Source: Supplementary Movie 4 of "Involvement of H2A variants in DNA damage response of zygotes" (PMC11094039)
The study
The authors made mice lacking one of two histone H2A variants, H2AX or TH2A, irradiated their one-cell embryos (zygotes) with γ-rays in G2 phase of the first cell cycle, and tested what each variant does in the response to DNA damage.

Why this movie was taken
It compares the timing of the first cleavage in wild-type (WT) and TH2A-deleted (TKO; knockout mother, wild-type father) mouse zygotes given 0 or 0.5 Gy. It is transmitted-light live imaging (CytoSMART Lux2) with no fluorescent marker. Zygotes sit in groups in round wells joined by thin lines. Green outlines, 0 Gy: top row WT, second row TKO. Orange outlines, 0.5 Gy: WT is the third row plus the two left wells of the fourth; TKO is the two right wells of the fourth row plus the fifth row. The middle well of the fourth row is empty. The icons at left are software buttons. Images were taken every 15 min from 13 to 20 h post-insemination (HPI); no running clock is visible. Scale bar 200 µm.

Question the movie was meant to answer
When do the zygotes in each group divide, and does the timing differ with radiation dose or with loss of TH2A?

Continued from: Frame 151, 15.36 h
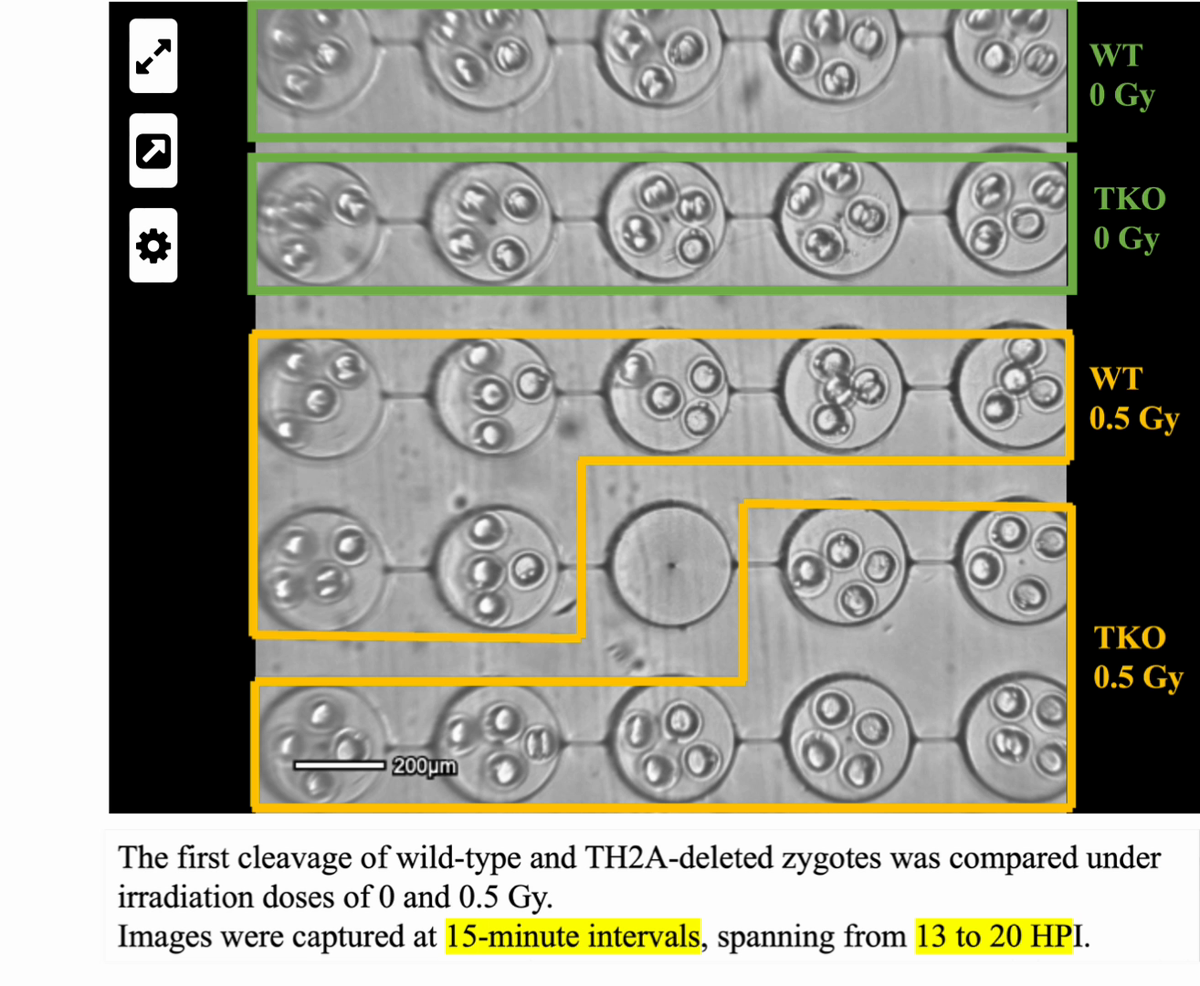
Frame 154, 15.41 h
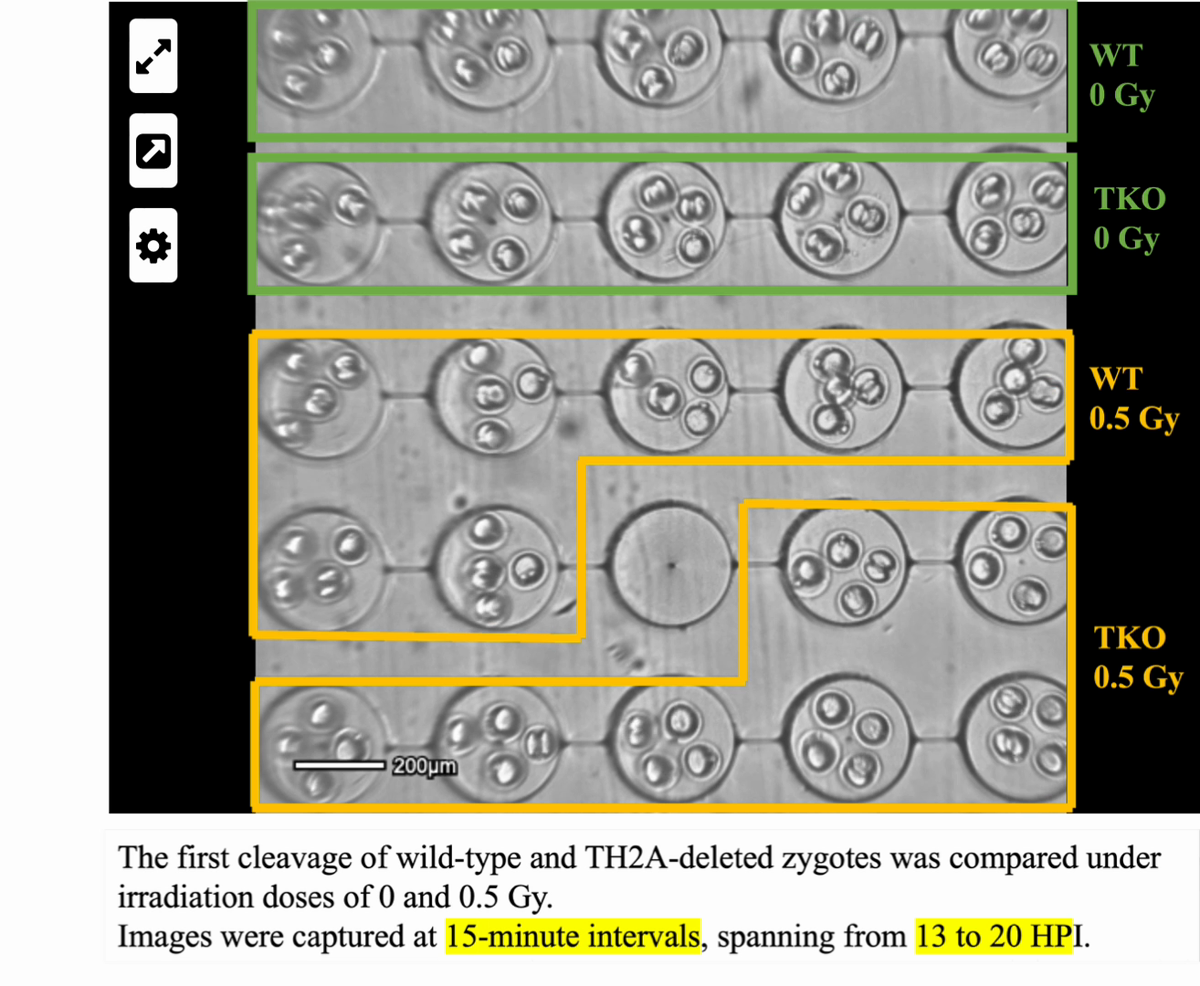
Release into cleavage accelerates among the irradiated zygotes, while the last unirradiated stragglers finish theirs. In the new image about eight more WT zygotes at 0.5 Gy are paired or notched, including the central and bottom cells of the second upper well, the central cell of the third and two cells of the second lower well. About five more irradiated TKO zygotes follow, among them the left cell of the bottom row's middle well: it was oval at 15.16 h and now has a waist, so the elongation probably was anaphase, completed as the actomyosin ring closed within one interval.

At 0 Gy, two WT and two TKO zygotes also divide, one of them the lower right cell of the TKO middle well, whose split is seen nearly end-on. Every unirradiated zygote that can be scored has now probably cleaved.

Roughly half the irradiated WT zygotes and a third of the irradiated TKO zygotes are divided. That gap is within what these numbers would produce by chance, so loss of maternal TH2A has not abolished the delay, and whether it lengthens it slightly is open.

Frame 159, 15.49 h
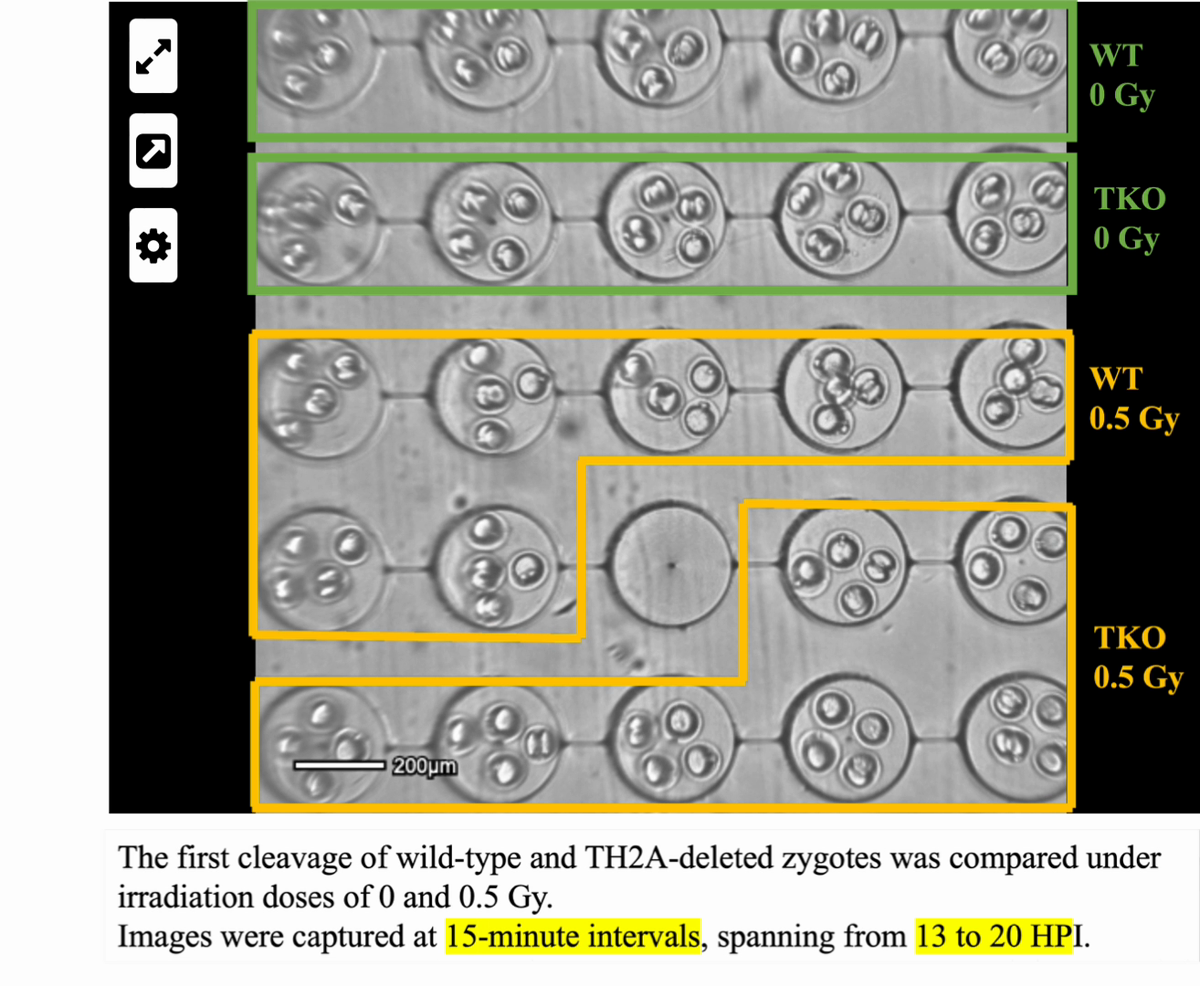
No zygote changes state in any group over these five minutes. The interval is shorter than the 15-minute sampling, so this is probably the same captured image and says nothing about whether division has paused.

The held image does catch irradiated zygotes partway through cytokinesis. The right cell of the last upper WT well at 0.5 Gy is elongated, with a waist biting in from one side and no line yet across it. The central WT cell in the third upper well is heart-shaped, its two lobes still bridged on the side opposite the notch. An actomyosin ring closing unevenly, as happens in many large eggs, would give both shapes, though in the heart-shaped cell a tilted pair of blastomeres could look similar. Cells like these have already passed any G2 hold and begun leaving mitosis, so their remaining delay is only the time needed to finish pinching. Their unnotched neighbours could still be in G2 or already in mitosis. Nothing here alters the WT–TKO comparison.

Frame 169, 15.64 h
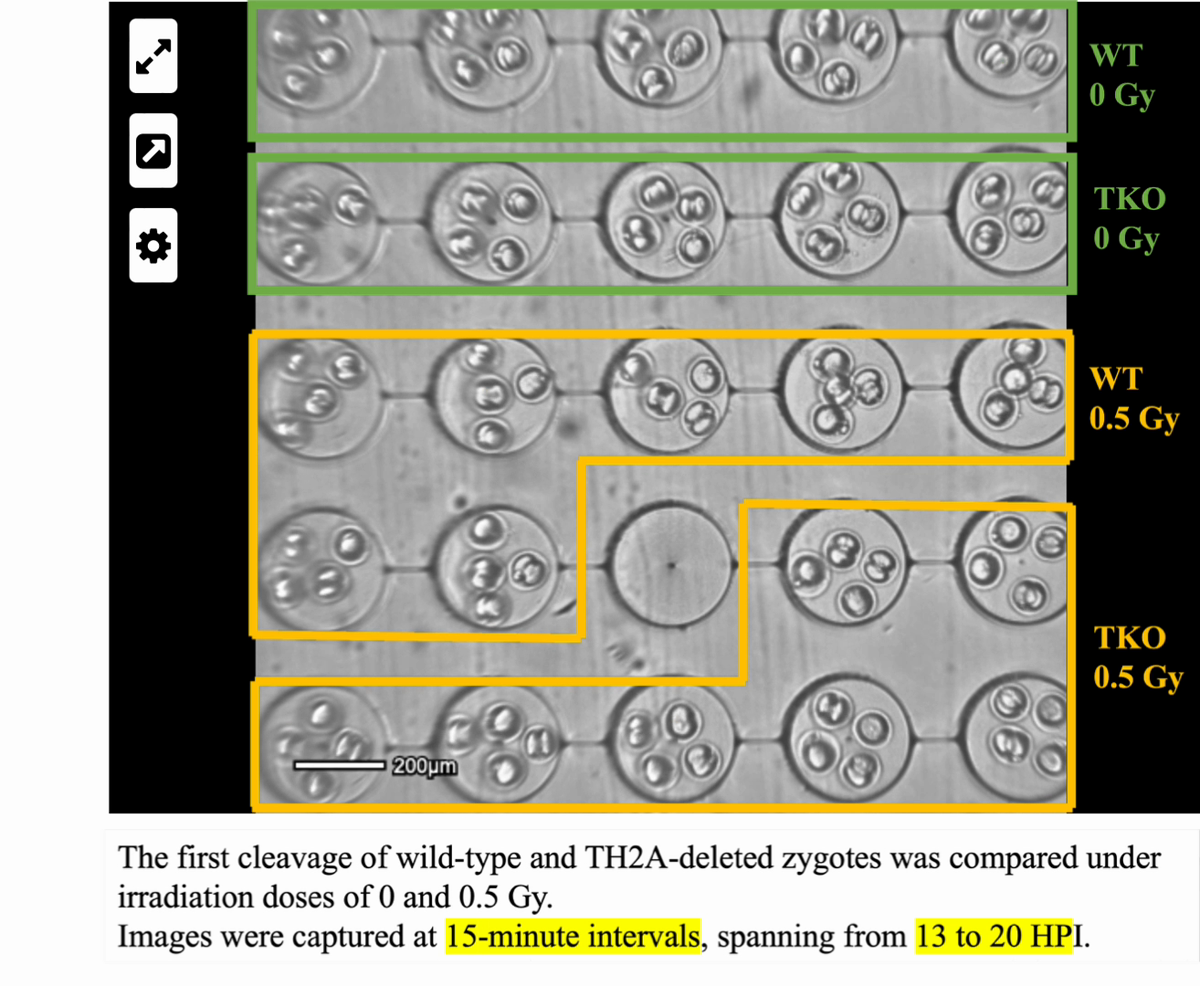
Release from the radiation delay continues in both genotypes. The new image, first seen at 15.64 h, shows about five more WT zygotes at 0.5 Gy as pairs, including the top cell of the second upper well, the lower right cell of the third and the right cell of the second lower well. About seven irradiated TKO zygotes follow, including the top cell of the fourth-row left well, and most of both irradiated groups have now divided. The half-notched cell of the last upper WT well is now two distinct blastomeres, so it really was caught in mid-cytokinesis. The heart-shaped WT cell keeps its two lobes with a deeper notch on the second side, which fits a furrow that started unevenly, though tilt is still possible.

The right cell of the second upper WT well and the upper TKO cell of the bottom row's middle well have become oval without a clear furrow, possibly anaphase elongation.

Unirradiated zygotes barely change, so cleavage is now confined to the irradiated groups. That fits Cdk1 restraint lifting cell by cell, with no obvious need for maternal TH2A.

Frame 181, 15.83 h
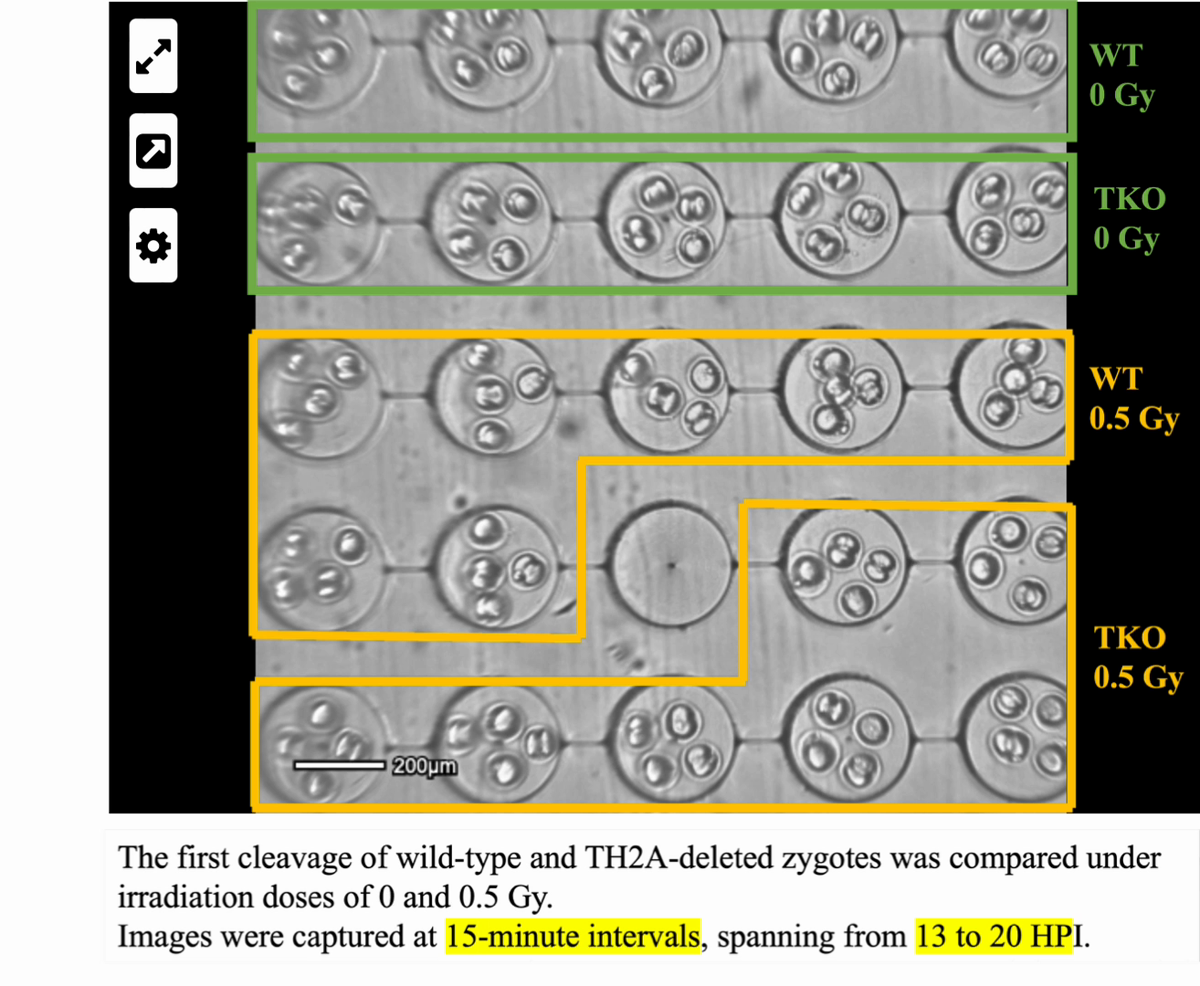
No zygote visibly changes state in any group over these 11 minutes. The interval is shorter than the 15-minute sampling and the cells look identical throughout, so this is probably one captured image held on screen, and it cannot show whether cleavage has slowed. The oval irradiated zygotes, one WT and one TKO, therefore remain unresolved.

The held image still shows undivided zygotes at 0.5 Gy in both genotypes, including the central cell of the last upper WT well and two in the fourth-row right TKO well. These slower cells may have been less far through G2 when irradiated, or may carry breaks that sustain checkpoint signalling for longer. The two TKO cells had become smooth and round by about 14.9 h, so if that rounding marks mitotic entry they are probably in mitosis now rather than still held in G2. How long the remaining cells take will show whether loss of maternal TH2A alters the late part of the delay, which the first dividers could not test.

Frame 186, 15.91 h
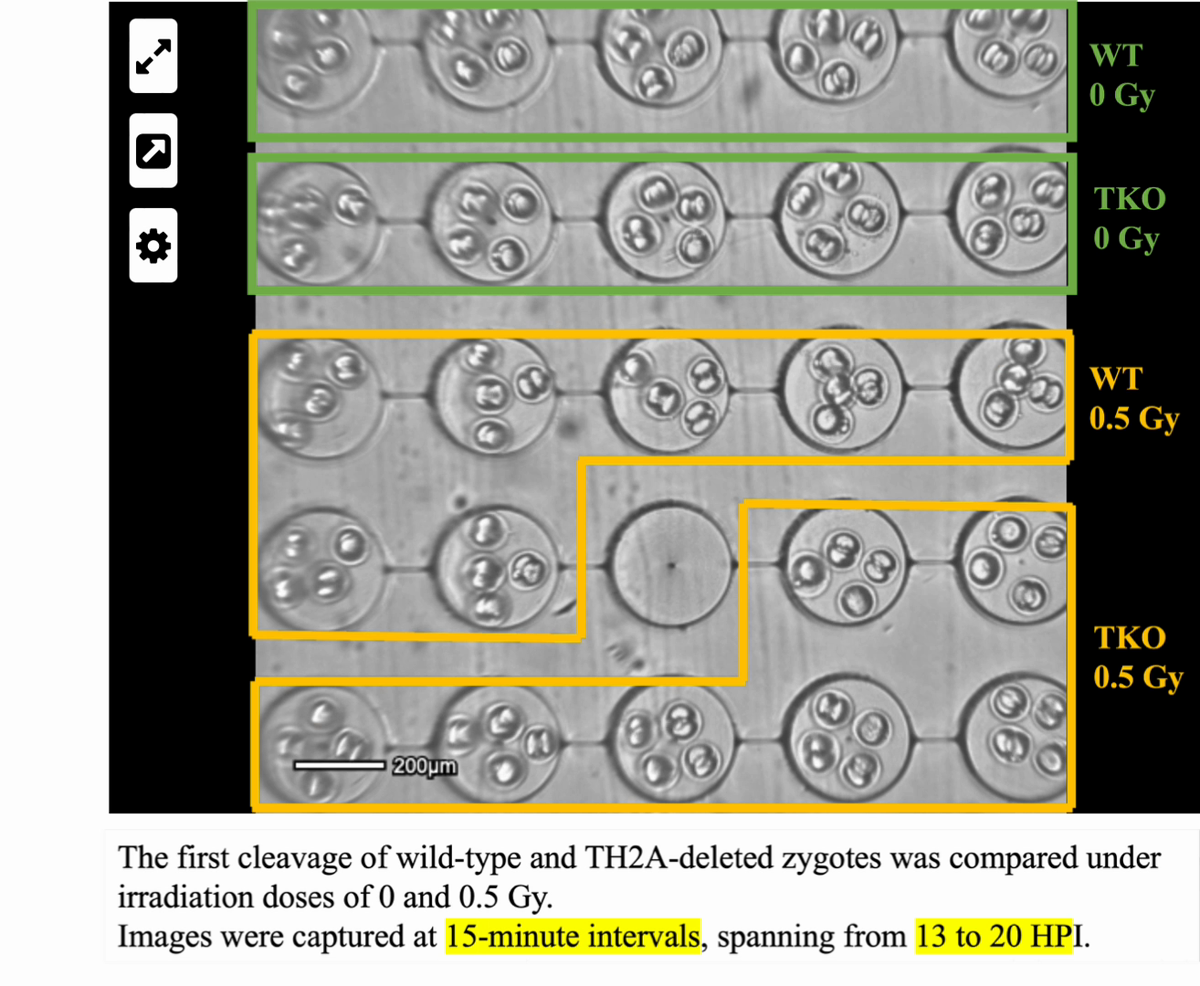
Cleavage resumes among the irradiated zygotes in a new image, and both genotypes contribute equally, with about four each. At 0.5 Gy the right cell of the second upper WT well, the upper right cell of the third and the central cell of the last become paired blastomeres, and the top cell of the second lower well is dumbbell-shaped. Four TKO zygotes in the bottom row also divide, one each in the second, middle, fourth and last wells. The unirradiated groups show no new division.

The zygotes that were oval in the previous image, the WT cell of the second upper well and the TKO cell of the middle well, are both now pairs. That supports the idea that they were in anaphase, with chromosome separation lengthening the cell before an actomyosin ring closed it within one sampling interval. Another TKO zygote, the upper right cell of the bottom row's fourth well, has now become oval.

A few rounded cells persist in both genotypes, including the bottom cell of the fourth upper WT well and two in the fourth-row right TKO well, so the late part of the delay remains untested.

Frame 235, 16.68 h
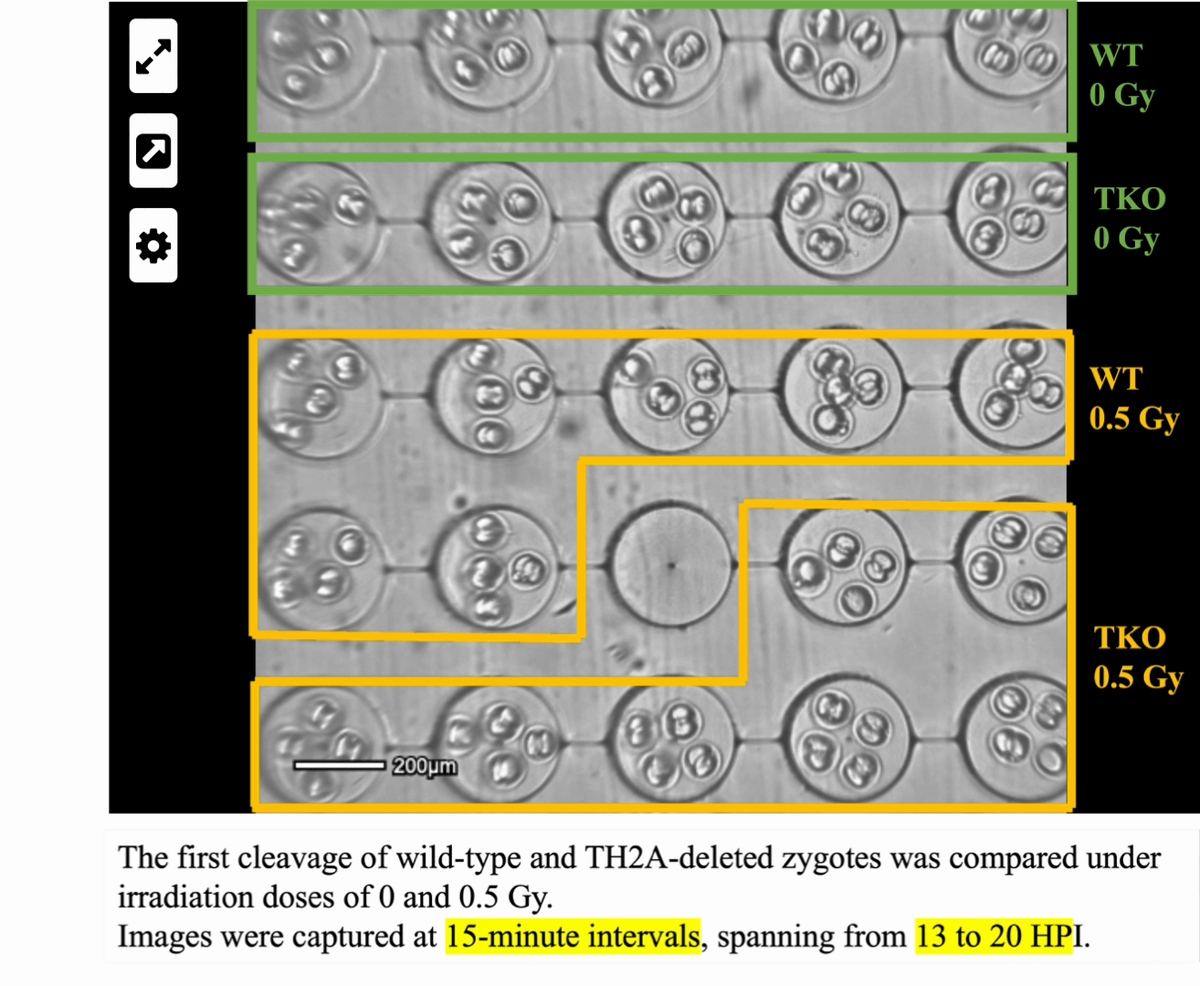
The wave of radiation-delayed cleavage makes its last large step at about 16.1 h and then tapers off. In that image about six irradiated TKO zygotes become pairs, including the top and left cells of the fourth-row right well and the upper right cell of the bottom row's fourth well, which had been oval. Two irradiated WT zygotes finish dividing, the top cells of the crowded fourth upper well and of the second lower well. Over the next two images only one blurred WT zygote, the left cell of the first lower well, may follow at about 16.7 h.

The top cell of the fourth-row right TKO well had become smooth and round by about 14.7 h, so it took about 1.5 h from rounding to cleavage, matching the normal length of first mitosis in other studies (PMC5575289). Its lateness therefore seems to have arisen before mitosis, as a G2 hold predicts. The surplus of TKO zygotes in this late step hints at a slightly longer delay without maternal TH2A, but the shift is about one imaging interval and could be chance.

A few single cells persist, including the bottom cell of the fourth upper WT well, the left cell of the fourth-row left TKO well and the lower right cell of the last bottom-row TKO well. They could still be held by the checkpoint, or be unfertilized.

